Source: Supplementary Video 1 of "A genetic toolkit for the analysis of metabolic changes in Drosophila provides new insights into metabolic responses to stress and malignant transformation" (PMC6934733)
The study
The authors made fly lines carrying FRET sensors for lactate, pyruvate and 2-oxoglutarate, plus an image-processing method that removes uneven autofluorescence, to compare metabolite levels across whole larval organs under stress, genetic manipulation and in tumours.

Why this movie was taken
It follows a single wing imaginal disc, dissected from a third-instar Drosophila larva and kept alive ex vivo under a confocal microscope, while oxygen is changed (transient hypoxia). The disc expresses the lactate sensor Laconic; the exact driver is not stated for this movie. Colours are a calculated FRET map, not raw fluorescence: lactate binding separates the sensor's CFP and YFP, so high FRET means low lactate and low FRET means high lactate. No colour key is visible in the supplied first and last frames, so which hues are high or low is unsure. Black is outside the disc. One panel; printed labels give time and oxygen condition. The clock runs from 0 to 21 min over 22 frames, about 1 min per frame. No scale bar is seen.

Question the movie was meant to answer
Does the Laconic FRET signal change when oxygen is changed, and if so when, where and how?

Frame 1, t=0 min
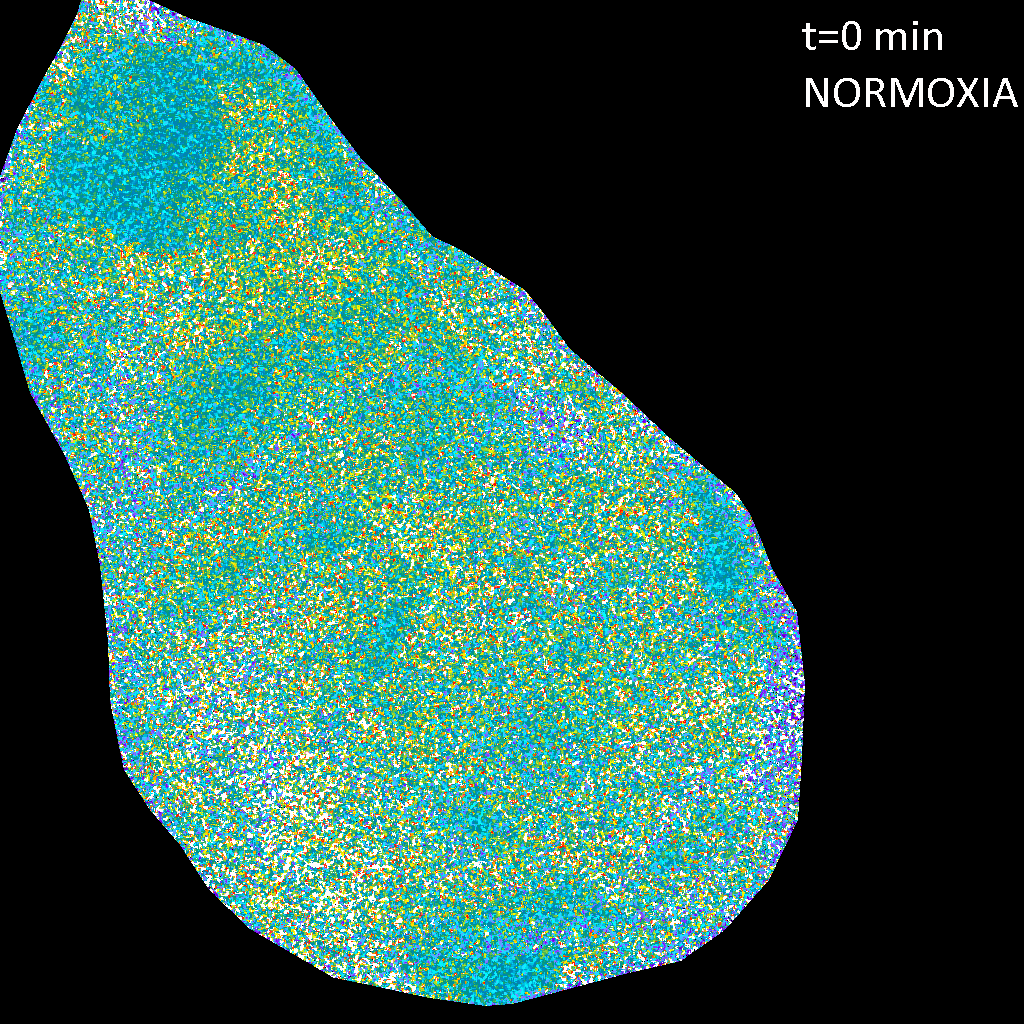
The wing imaginal disc is a folded epithelial sac that will form the adult wing and dorsal thorax. Its tapered end is probably the prospective notum and its broad end the wing pouch, with the hinge between them. Its cells split glucose to pyruvate, which mitochondria oxidise when oxygen is available; lactate dehydrogenase converts some to lactate, regenerating the NAD+ that glycolysis needs. Normal third-instar wing discs express little of this enzyme (PMC10312709), so the starting capacity is probably modest, though baseline lactate need not be zero. Laconic reports the balance of lactate production, consumption and export: bound lactate lowers its FRET. Oxygen withdrawal will test whether slowed respiration diverts pyruvate to lactate. A shift within minutes would more likely reflect redox state and existing enzyme than induced transcription, which is slower.

Now, in normoxia, the disc shows a mixed resting FRET pattern. A large patch in the presumed notum and smaller ones at the pouch margin are relatively uniform and slightly lower on the scale than their surroundings, while much of the pouch and hinge is a fine mosaic of values. Those patches could reflect regional metabolism, but also tissue folding or sensor abundance; the grain is probably ratio noise, not cell-to-cell differences. There is no key, but the display is one continuous scale that starts at the value given to the blank background, so the end next to background is probably low FRET, meaning more lactate.

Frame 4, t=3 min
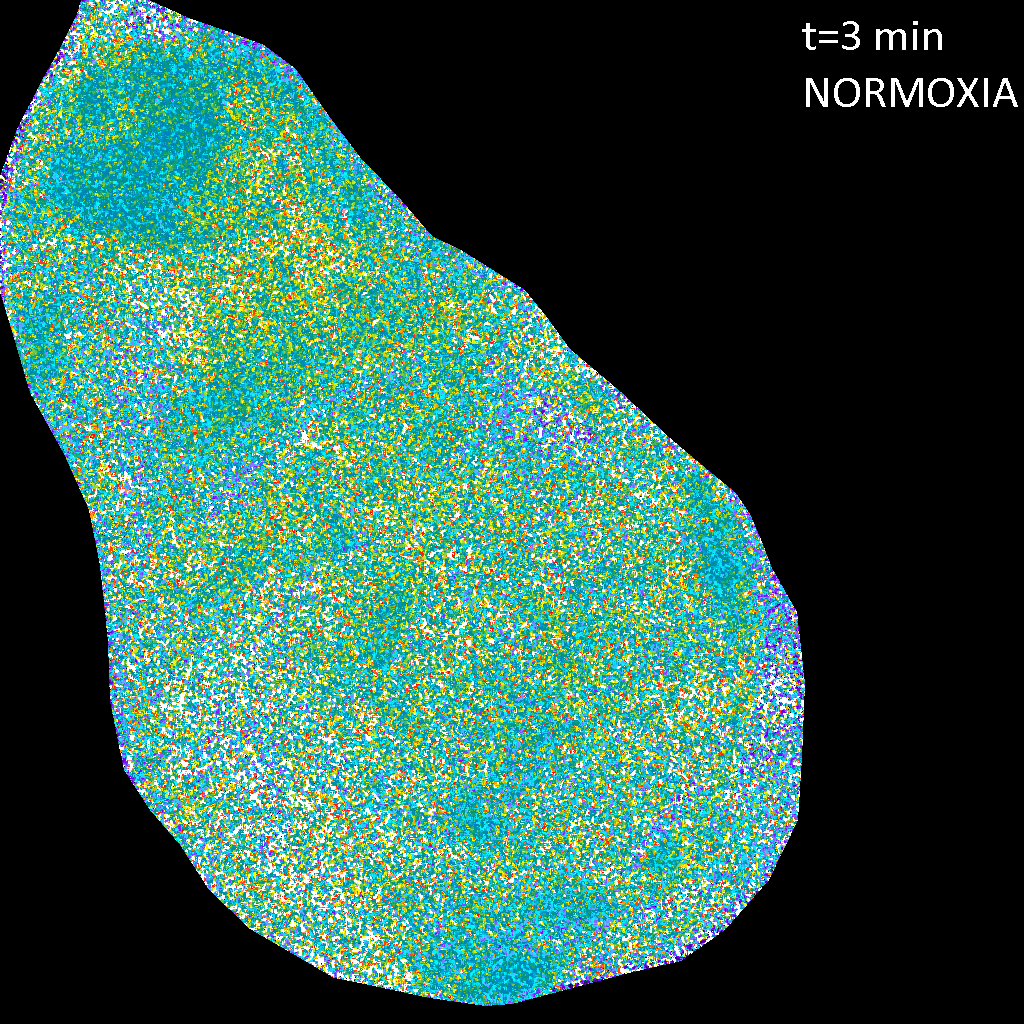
The disc holds its resting state through three minutes of normoxia, with no sustained shift in Laconic FRET that stands out from minute-to-minute flicker. Under constant oxygen, this probably means that lactate production is roughly matched by its oxidation and export, and that dissection has not set off a fast metabolic drift. A slow or small drift could still be hidden in the noise.

The regional pattern persists: the large patch in the presumed notum and the smaller ones at the pouch margin stay in place, while the fine grain in the hinge and pouch reshuffles every minute. Cells could not plausibly swap lactate levels so often in random directions, which strengthens the reading of the grain as ratio noise. The patches are a stable property of the tissue, but stability alone cannot separate regional metabolism from folding or sensor abundance. Any oxygen response should therefore be judged as a lasting regional shift from this baseline.

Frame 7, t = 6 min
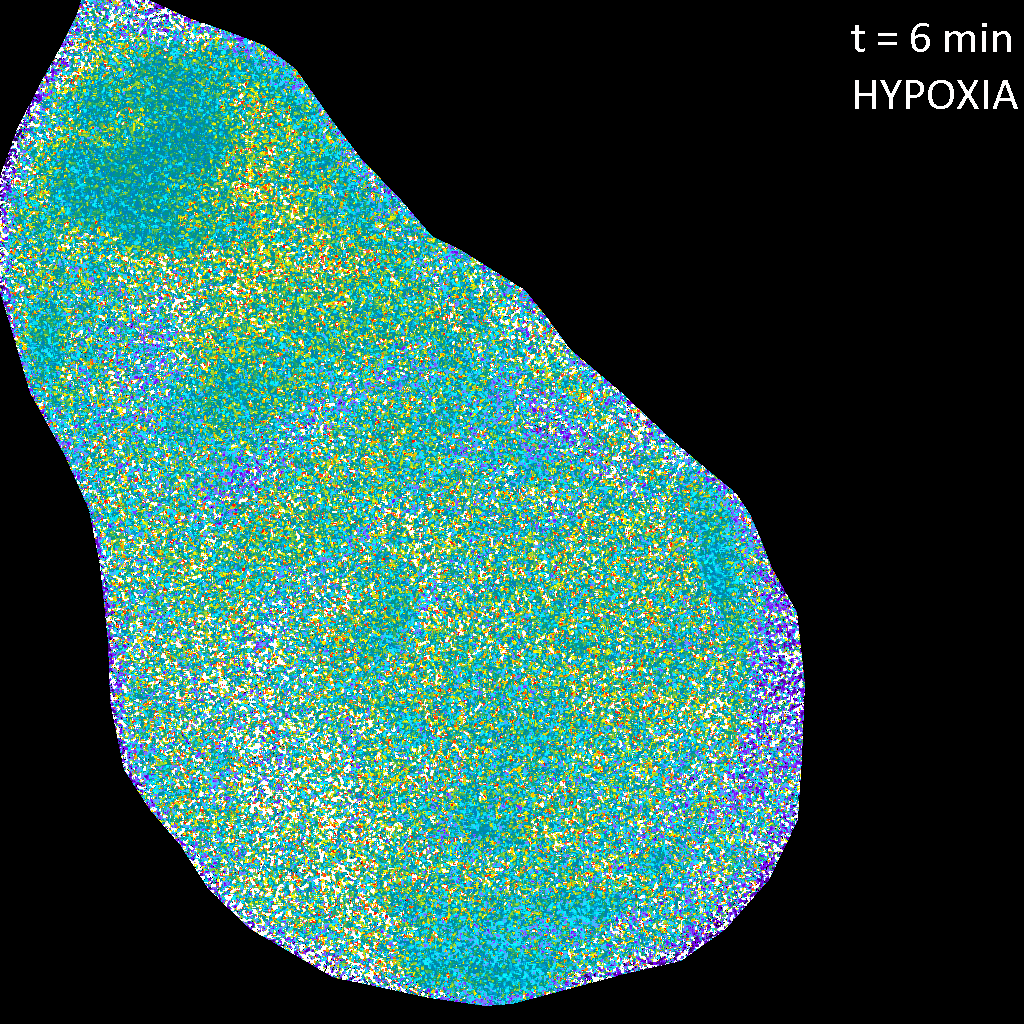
The disc's cells hold their resting balance through the last two normoxic minutes, then respond in the first hypoxic frame. Laconic FRET falls across most of the disc, its median dropping by about 2.4% of the displayed scale in one minute, against less than 1% in any normoxic minute, so this is more than flicker. The fall is largest along the outer margin and in a narrow oblique strip of the hinge, and clear in much of the pouch. The central pouch and the presumed notum core barely change.

This fits falling oxygen slowing the respiratory chain: NADH builds up, and existing lactate dehydrogenase uses it to turn pyruvate into lactate, lowering FRET. The direction rests on the likely polarity of the scale. Marginal cells might respond first because they are more exposed to the medium; their ratios are noisier, but they were not falling in normoxia. Acidification could add to the fall, although Laconic in vitro is only slightly affected at acidic pH (PMC3582500). One frame cannot show persistence; a lactate rise should last and spread.

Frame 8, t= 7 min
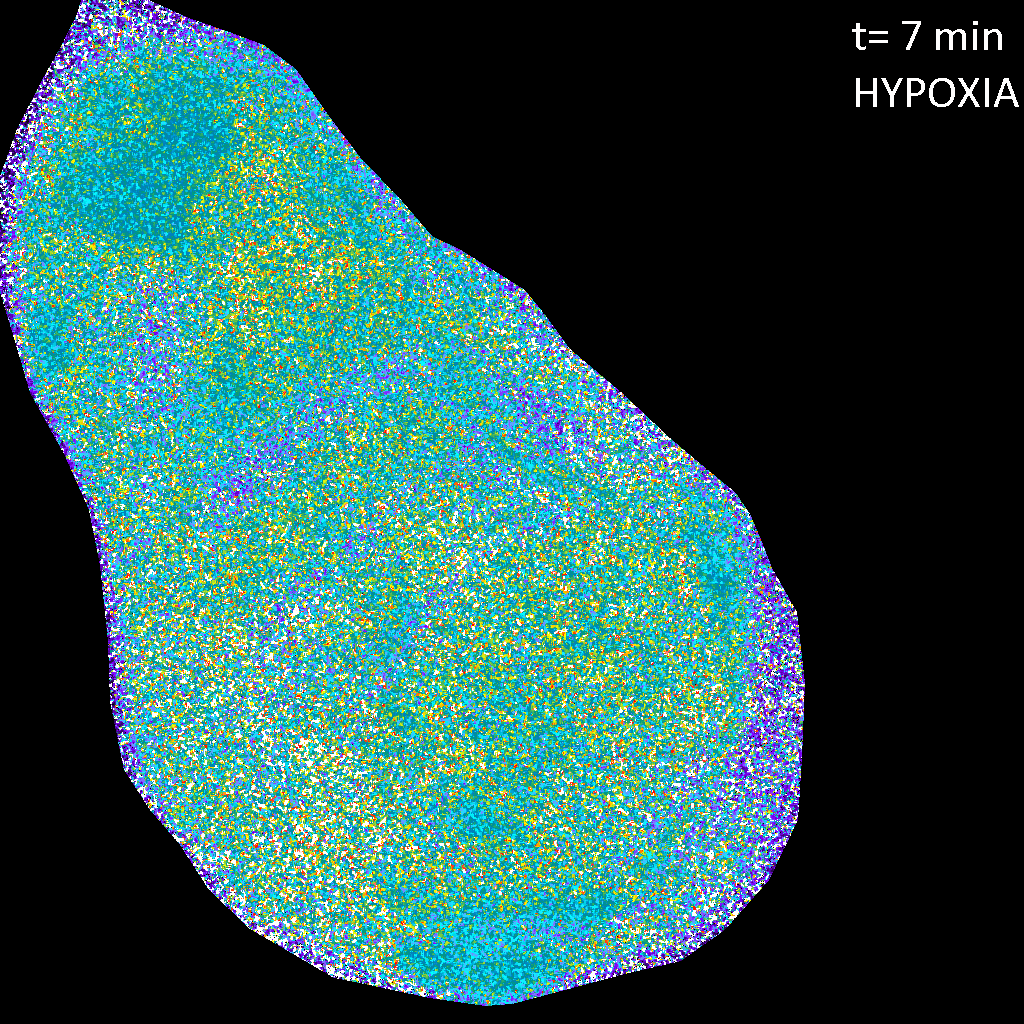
The disc's hypoxic response persists into a second minute and spreads, which makes a real metabolic shift likely. Laconic FRET falls further along the presumed notum edge and the outer pouch margin, and also through the hinge, where the oblique strip becomes more distinct. The presumed notum core changes only slightly, and the central pouch remains close to its resting mixture.

If low FRET is the end being approached, as the scale suggests, cells are making lactate faster than they can oxidise or export it, as scarce oxygen leaves NADH for lactate dehydrogenase to reoxidise. The unevenness could reflect local differences in enzyme, transport or oxygen supply. The tissue has moved very little inside its fixed outline, and the response reaches well inward of the edge, so background entering the rim cannot explain most of it. Rim ratios are still the noisiest, so the hinge is the better evidence, and acidification remains possible.

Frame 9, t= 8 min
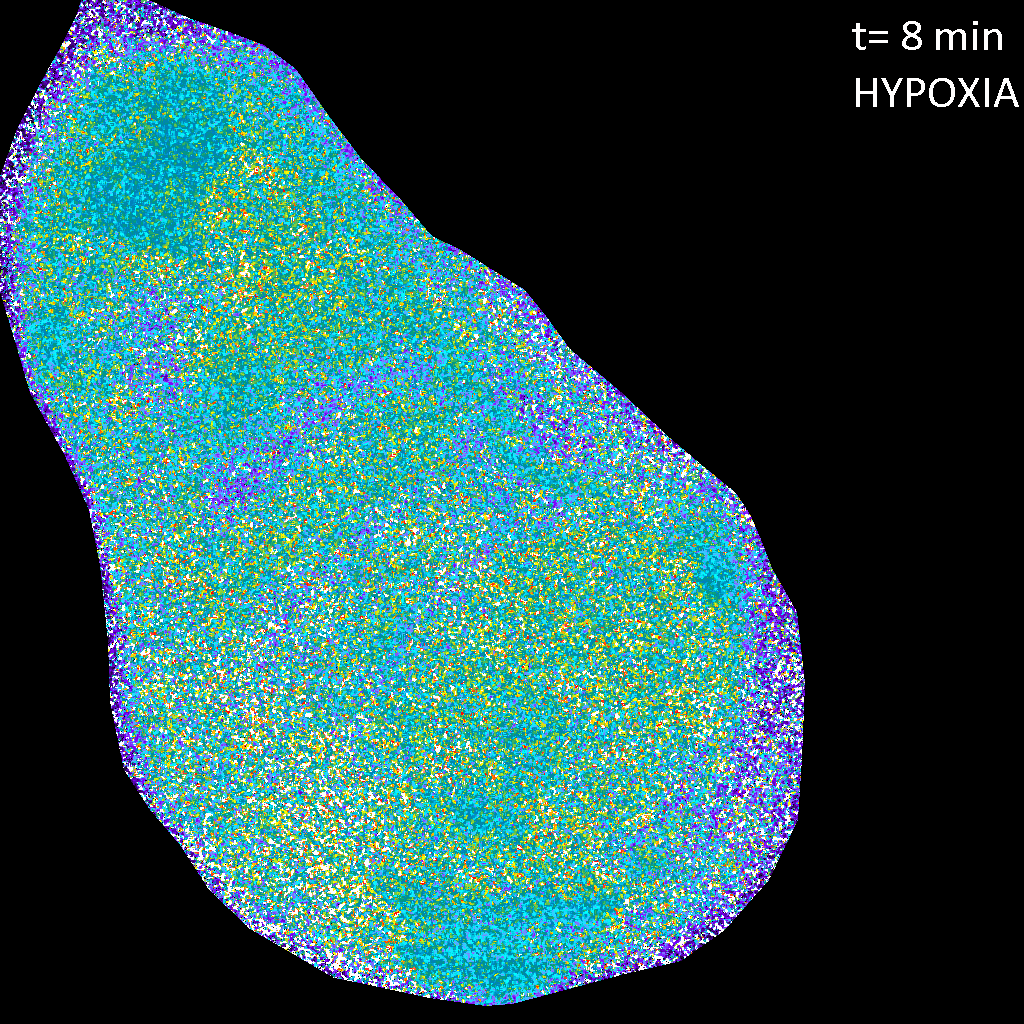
The disc's hypoxic shift continues for a third minute and now reaches more of the interior, which strengthens the case for a real metabolic response. In the hinge, the low-FRET strip becomes a continuous oblique band, probably along a fold; a fold is known to separate notum from hinge in mature discs (PMC2039746), though this band is not identified by a marker. The adjoining upper pouch falls too, while the central pouch has so far moved only slightly. The inner lower pouch keeps a broad mixture, but its highest values have thinned since normoxia, so it is responding as well.

This gradual build-up is what lactate accumulation should look like: with respiration slowed, existing lactate dehydrogenase keeps reoxidising NADH, and lactate collects faster than cells export it. Folded tissue might lose oxygen or retain lactate more readily, but depth or sensor signal along a fold could also make the shift easier to see there. Acidification of the sensor is not excluded.

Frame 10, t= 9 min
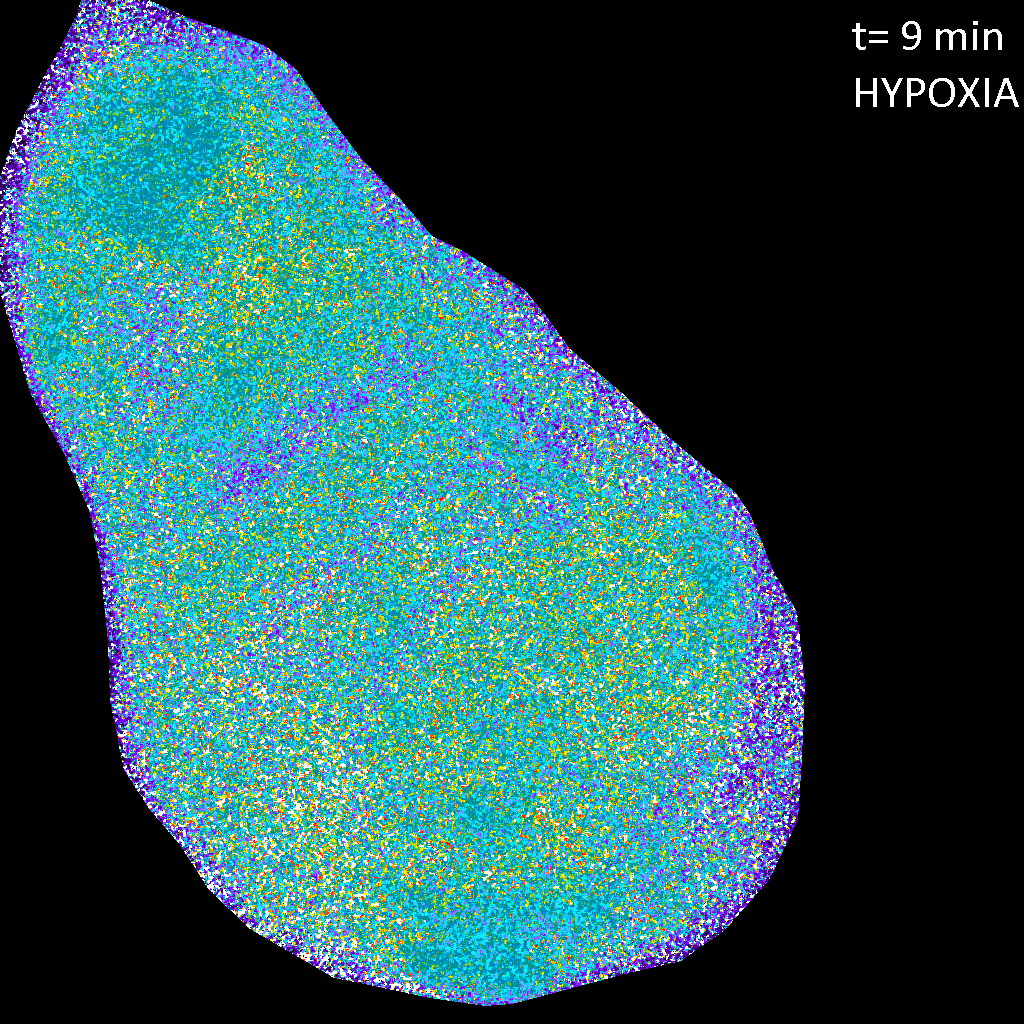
The disc's hypoxic shift deepens more slowly in its fourth minute, and the balance moves from hinge to pouch. The proximal hinge pauses and its oblique band stays low along its whole length, while Laconic FRET keeps falling in the tissue on the pouch side of the band, in the central pouch and in the inner lower pouch. The rim also continues to fall, and the presumed notum surround falls a little.

Proximal tissue may be nearing a balance at which lactate export and residual oxidation match its production, while pouch cells, which started later, are still gaining lactate as hindered respiration leaves NADH for lactate dehydrogenase. Later oxygen loss in the pouch, or less enzyme there, could produce this delay, and ratio noise makes single-minute differences uncertain. The band's fixed position suggests a fold-linked feature rather than a spreading wave of lactate. Return of oxygen would test whether the shift is reversible.

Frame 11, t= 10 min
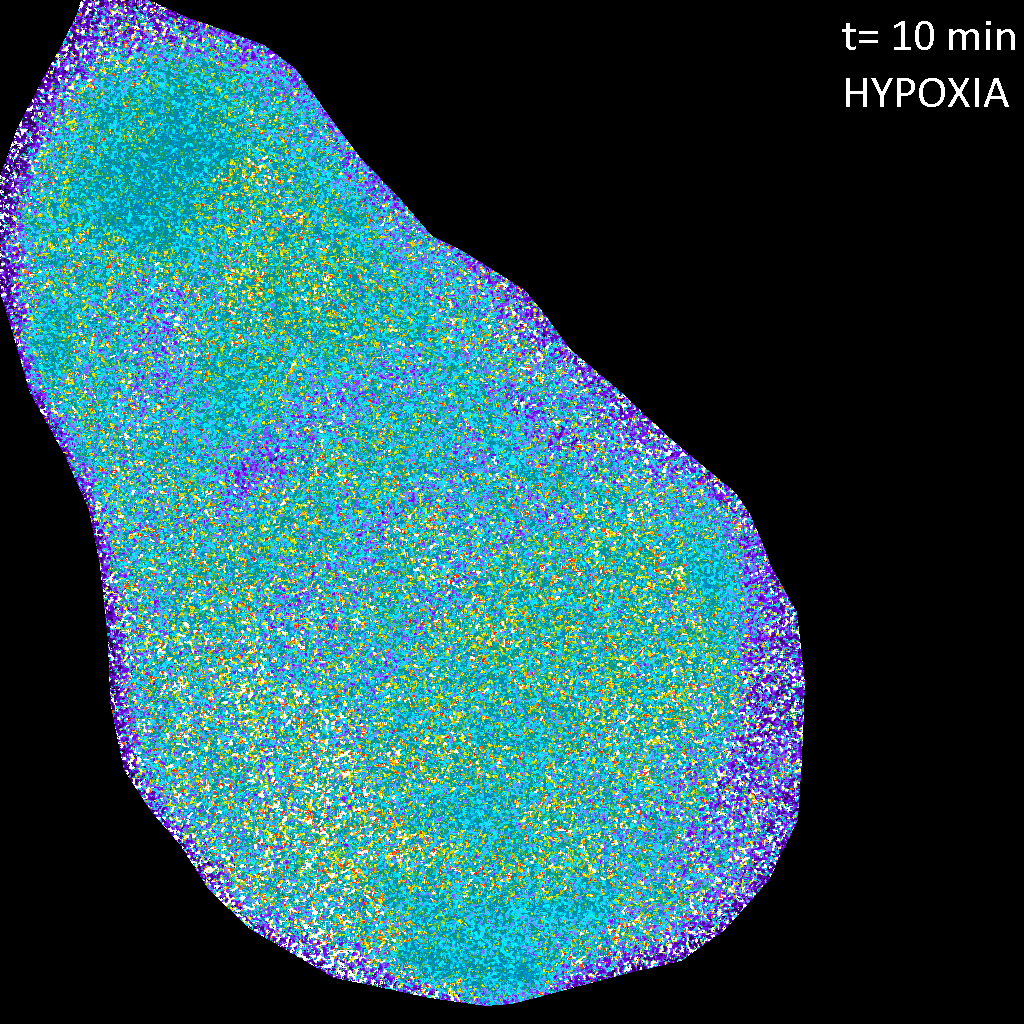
The disc's hypoxic shift deepens in its fifth minute, mostly in the pouch. Laconic FRET falls in the upper, central and outer pouch together, with values near the low end becoming scattered through the tissue, while the hinge falls only slightly. The inner lower pouch holds the lower level it has reached. The presumed notum core changes little.

Respiration is probably now limited in most pouch cells too, so lactate is accumulating across the epithelium rather than mainly in proximal tissue. The central pouch has moved in one direction for three successive minutes, so delayed accumulation is a better reading than flicker. Slower loss of oxygen from the pouch or a slower rise in lactate production would both give this delay.

The oblique hinge band stays low on the same line, most conspicuous at its lower end, while the pouch falls toward it. Its level has hardly changed for two minutes, as expected if the hinge is close to a new balance.

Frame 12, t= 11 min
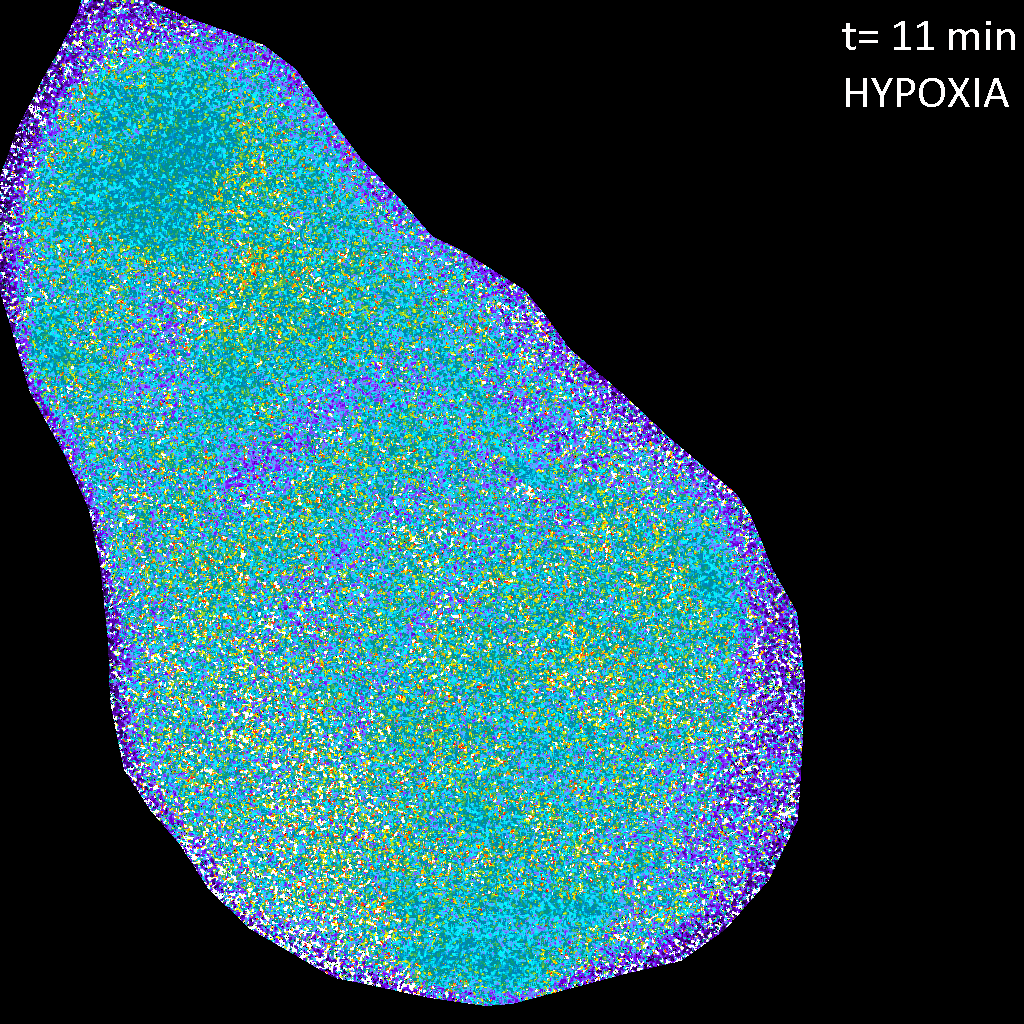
The disc's hypoxic shift continues for a sixth minute, as Laconic FRET falls again in the hinge and through the upper, central, outer and inner lower pouch. Values near the low end cluster into small patches in the upper pouch. The upper pouch has moved the same way in every hypoxic frame and the central pouch for four minutes, so flicker is an unlikely explanation. The presumed notum core is only slightly lower.

Pouch cells are probably still making lactate faster than they oxidise or export it, using enzymes already present.

The oblique hinge band keeps its place and stands out along its full line. A fixed fold whose cells, depth or signal strength bias the ratio explains its constant position well, so the band marks where the shift shows best, not necessarily where lactate is highest.

